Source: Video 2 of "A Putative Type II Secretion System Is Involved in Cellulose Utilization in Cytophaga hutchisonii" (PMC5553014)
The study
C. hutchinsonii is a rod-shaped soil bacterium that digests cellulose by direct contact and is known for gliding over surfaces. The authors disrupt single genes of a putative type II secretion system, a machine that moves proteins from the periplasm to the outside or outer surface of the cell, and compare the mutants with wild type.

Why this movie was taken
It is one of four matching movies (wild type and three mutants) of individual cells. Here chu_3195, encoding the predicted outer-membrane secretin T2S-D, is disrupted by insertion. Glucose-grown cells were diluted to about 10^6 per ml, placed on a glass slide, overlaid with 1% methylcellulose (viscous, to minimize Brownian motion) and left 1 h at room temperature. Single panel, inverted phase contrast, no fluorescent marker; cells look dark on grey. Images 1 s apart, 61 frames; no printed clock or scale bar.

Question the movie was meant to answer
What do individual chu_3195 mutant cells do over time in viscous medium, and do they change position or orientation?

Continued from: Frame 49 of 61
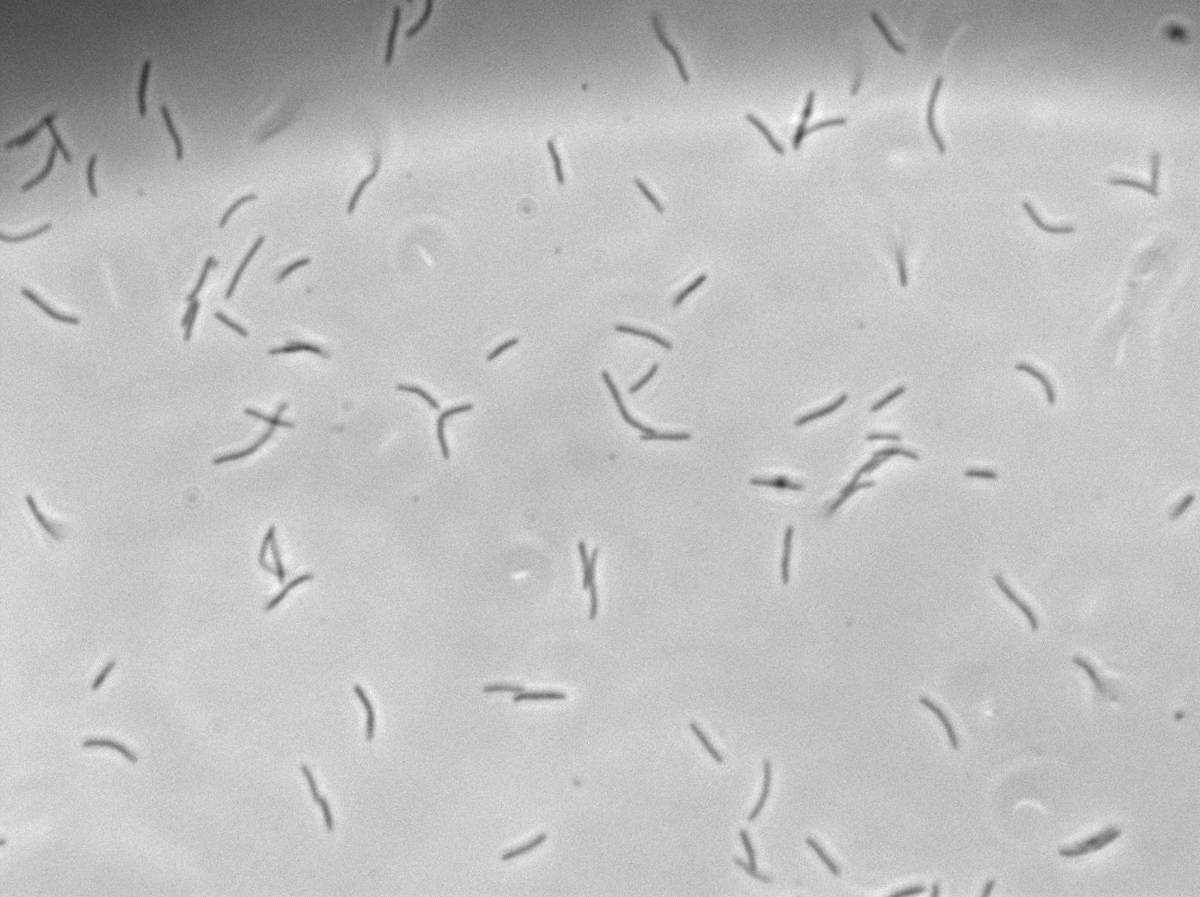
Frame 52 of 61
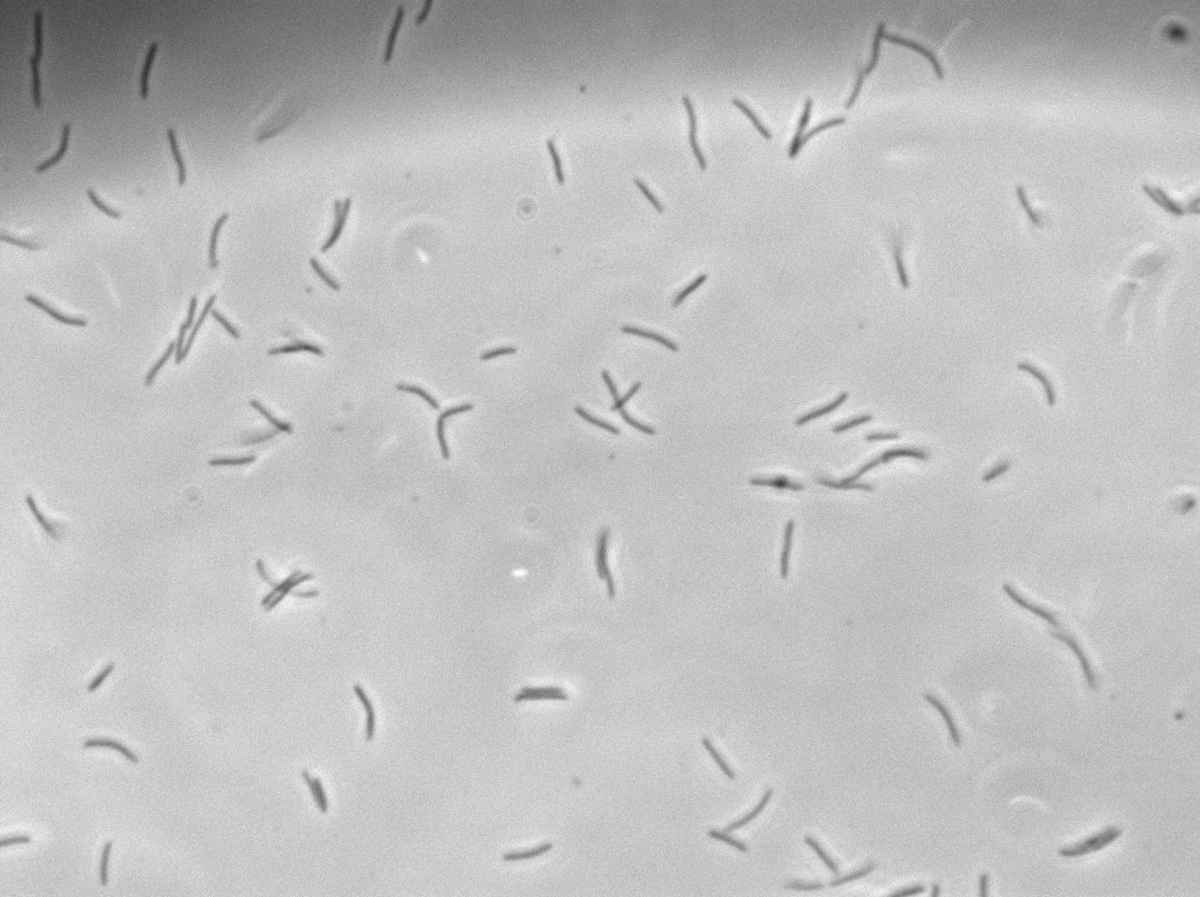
Gliding mutants use the same motion both to align and to separate. Below the middle, one rod slides about its own length along its partner until they lie side by side, while the top-left clump breaks up, leaving two rods nearly end to end. Near the middle, a rod runs leftward about a body length, past or across a curved cell, and another slides onto that cell, so neither is blocked.

The repeatedly standing mutant slows, then swings counterclockwise by nearly 40° in the last second as its far end begins to blur, probably starting to lift on open glass, without a neighbour to push against. At the right edge another cell foreshortens to a blurred dot, probably now held by one pole. The tilted rod beside the top cluster does the reverse and sharpens in the last second.

At the upper right, a curved mutant flips its bend within a second and glides to a neighbour while turning counterclockwise. Left of the middle, an isolated rod turns clockwise by about 75°. The overlapping pair just below the middle swings one way, then back, so apparent turning direction can reverse within seconds, though one-second sampling could miss larger rotations. The kinked central cell remains fixed.

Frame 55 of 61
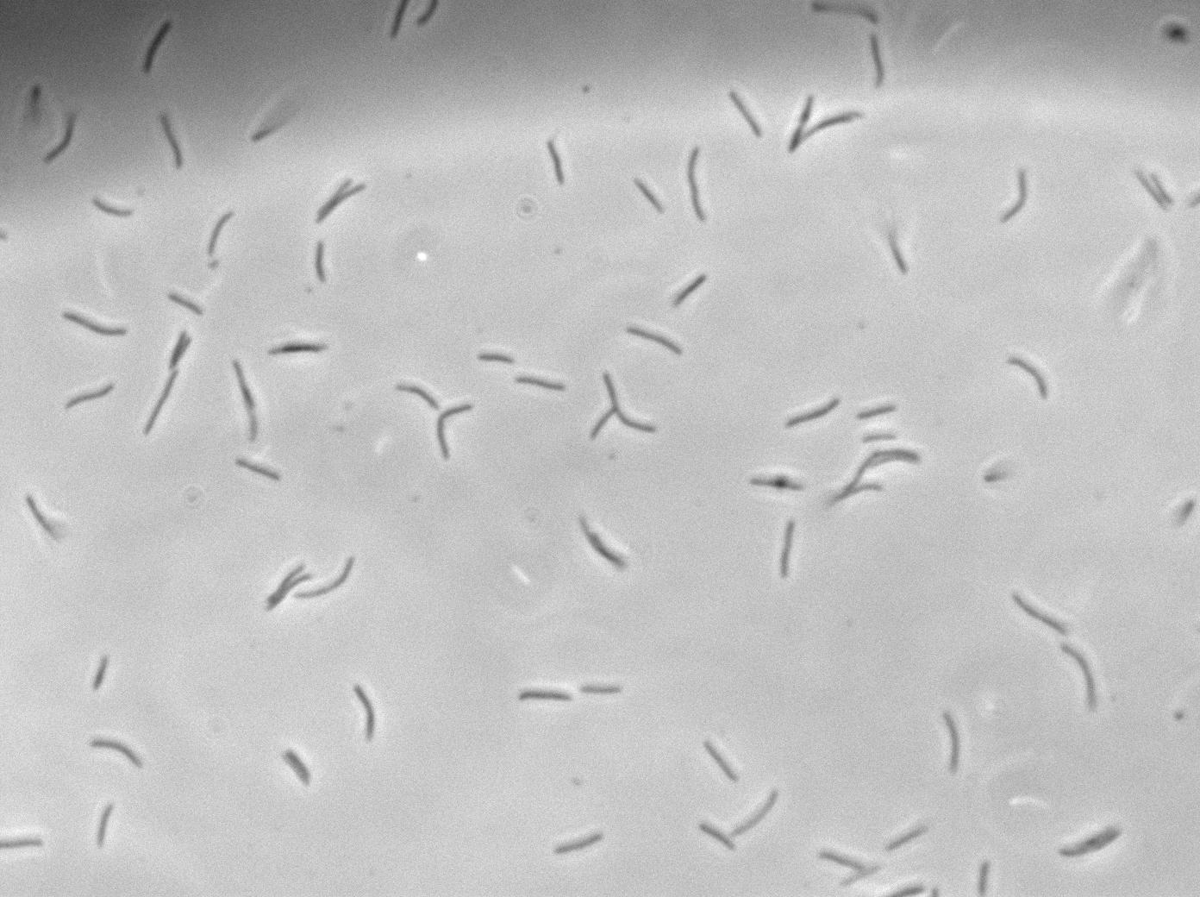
Gliding mutants turn brief alignments back into separation, so lying side by side was only a stage in sliding past or back. The parallel pair below the middle slides out end to end in three seconds, and the X near the middle becomes a Y as one cell pulls along its crossing partner. Its former neighbour glides left about a body length toward a short rod.

At the left, one cell leaves the clump leftward while a nearby long rod moves right, again against flow. A V there keeps one arm blurred for two seconds, then opens almost into a line within the next, probably as that arm regains the glass.

Lifting continues. The mutant that has twice stood on end now tilts up a third time, alone right of the arched group, until only one pole stays sharp. A pair just below the middle blurs and refocuses at a new angle, and the right-edge dot lengthens again. At the upper right, a long curved cell flips from arch to cup and back while advancing, fitting rolling. The kinked central cell remains fixed.

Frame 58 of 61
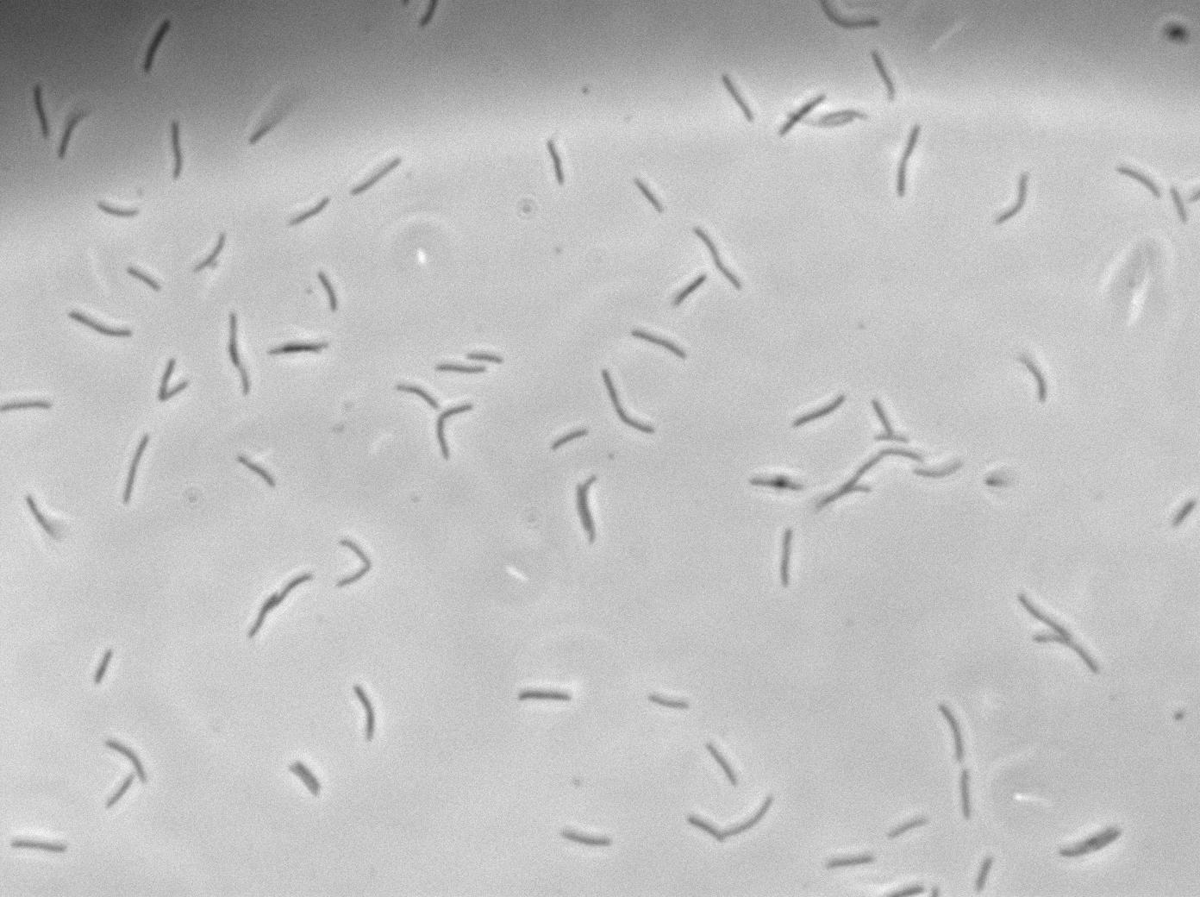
Gliding mutants can also be bent sharply, probably when the two halves of a cell are pulled differently. At the left, the long curved cell beside a clump folds from an open arc to a hook, then to a sharp kink, within about two seconds. The bend deepens without changing side, so rolling alone does not explain it; a flexible envelope or a hinge between unseparated daughters could. In the lower right, a short rod passes through a hook as it glides about one and a half lengths and turns steeply beneath a curved cell.

Regained contact again restores movement: near the upper right, a blurred, tilted rod sharpens and glides upward by about its own length. The right-edge cell that had foreshortened to a dot also lies flat in place.

Partners keep separating: near the middle, a rod slides leftward past a shorter cell, and one arm of the Y leaves its bent partner. The kinked central cell remains fixed.

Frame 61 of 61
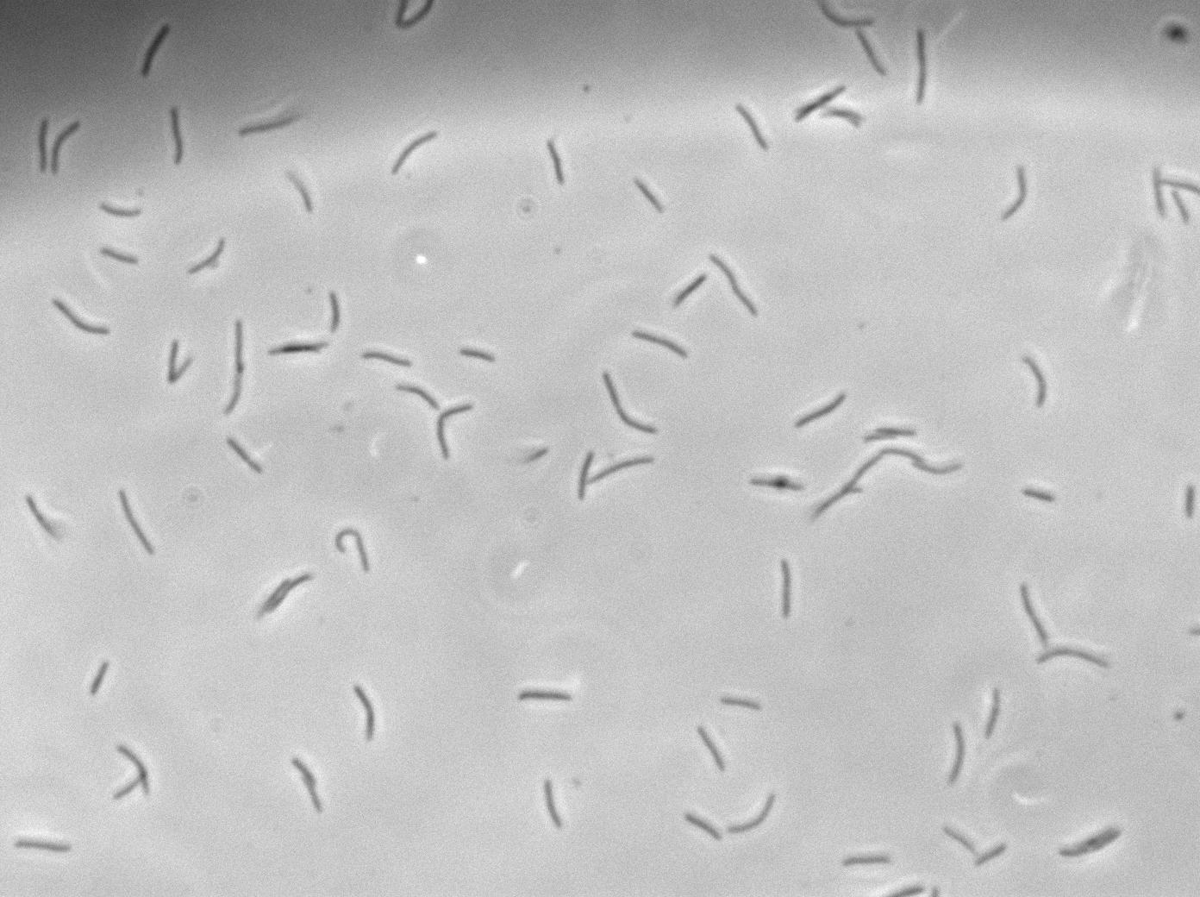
The gliding mutants stay motile to the end, and the hooked cell at the left now argues for a flexible envelope over my suggested hinge between daughters. Its bend shifts from mid-cell toward one pole and rounds into a crook while the other arm straightens, which a fixed joint would not allow.

The mutant that has risen onto one pole three times lies flat within a second, then glides away by more than a body length, so repeated lifting still leaves it able to travel. Below the middle, another rod glides right about two body lengths in nearly equal steps, and two end-to-end cells at the lower right slide past each other in opposite directions. Conversely, an isolated upper-left rod turns clockwise by about 90° as one end blurs, probably held by the other pole. The central kinked cell remains fixed.

Over the minute, individual mutants change both position and orientation. Intact chu_3195 is therefore dispensable for gliding here; whether speed or the moving fraction is normal requires the wild-type movie.

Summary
*Cytophaga hutchinsonii* has no flagella. In related gliders, envelope motors move adhesins along the cell, and the cell advances where an adhesin grips. This movie shows the resulting motion, not those molecules. Lacking intact chu_3195, many mutants still glide: by 4 s some have travelled up to three body lengths, in directions unlike their neighbours', and travel continues to 60 s. Gliding cells also turn, sometimes by more than 70° within three seconds, and clockwise more often than counterclockwise as viewed. They pass, cross and leave one another, so most contacts are temporary. From about 7 s, curved gliders repeatedly reverse their bends, probably by rolling. Some cells rise onto a pole. One stands by 14 s, lies flat by 30 s and glides; stands again by 38 s, is flat by 45 s and glides; then tilts up a third time from 51 s, lies flat at 58 s and glides off. Grip probably shifts between one pole and the cell's length. Meanwhile a fixed subset, including the central kinked cell, holds position and orientation throughout.

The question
Individual chu_3195 mutants do change both position and orientation, by gliding, pivoting, tilting and settling, although a subset stays fixed. The movie answers this clearly. Frames 1–5 show the first directed travel, frames 9–12 show turning, frames 31–61 show one cell cycling between flat, gliding and raised states, and frames 49–61 show gliding persisting. Opposed headings beside stationary neighbours argue against flow, and sustained travel in methylcellulose argues against Brownian motion. Intact chu_3195 is therefore not required for gliding here. The companion movie numbered as wild type looks alike when tracked the same way: separable moving cells in both typically cover about 0.3 body lengths per second, and about one in six objects stays put for the whole minute (13 of 81 here, 12 of 78 there, a few of them debris). One movie per strain rules out a gross defect, not a small one, and the tracking misses the fastest and most crowded cells.

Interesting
First, curved gliders flip between arch and cup, often within a second (frames 7–11, 43–46). This could mean rolling along a helical adhesin track; gliding *Flavobacterium johnsoniae* cells do rotate [PMC9870892]. I am moderately confident, but active bending remains possible, and the hook in frames 57–61 shows that at least one cell bends. Faster imaging with a spot label on one flank, or labelled adhesins, would separate them.

Second, cells stand on one pole and later resume gliding (frames 15–61). A wild-type cell also foreshortens to a dot and lies down again, so this is not peculiar to the mutant. Reversibility is clear; polar adhesion with motor-driven lifting is a guess. Imaging adhesins at the glass by TIRF, and adding a proton uncoupler, would test it.

Third, turning is handed: 45 tracked cells turn net clockwise and 13 counterclockwise, and the wild-type movie leans the same way more weakly (28 to 14). A handed adhesin track is a plausible cause, untested here.

Fourth, several cells keep the same place and angle throughout while neighbours glide past. The split is clear; its cause is not. They might be dead, firmly adhered or motor-inactive. Viability stain and gentle detachment could distinguish these.

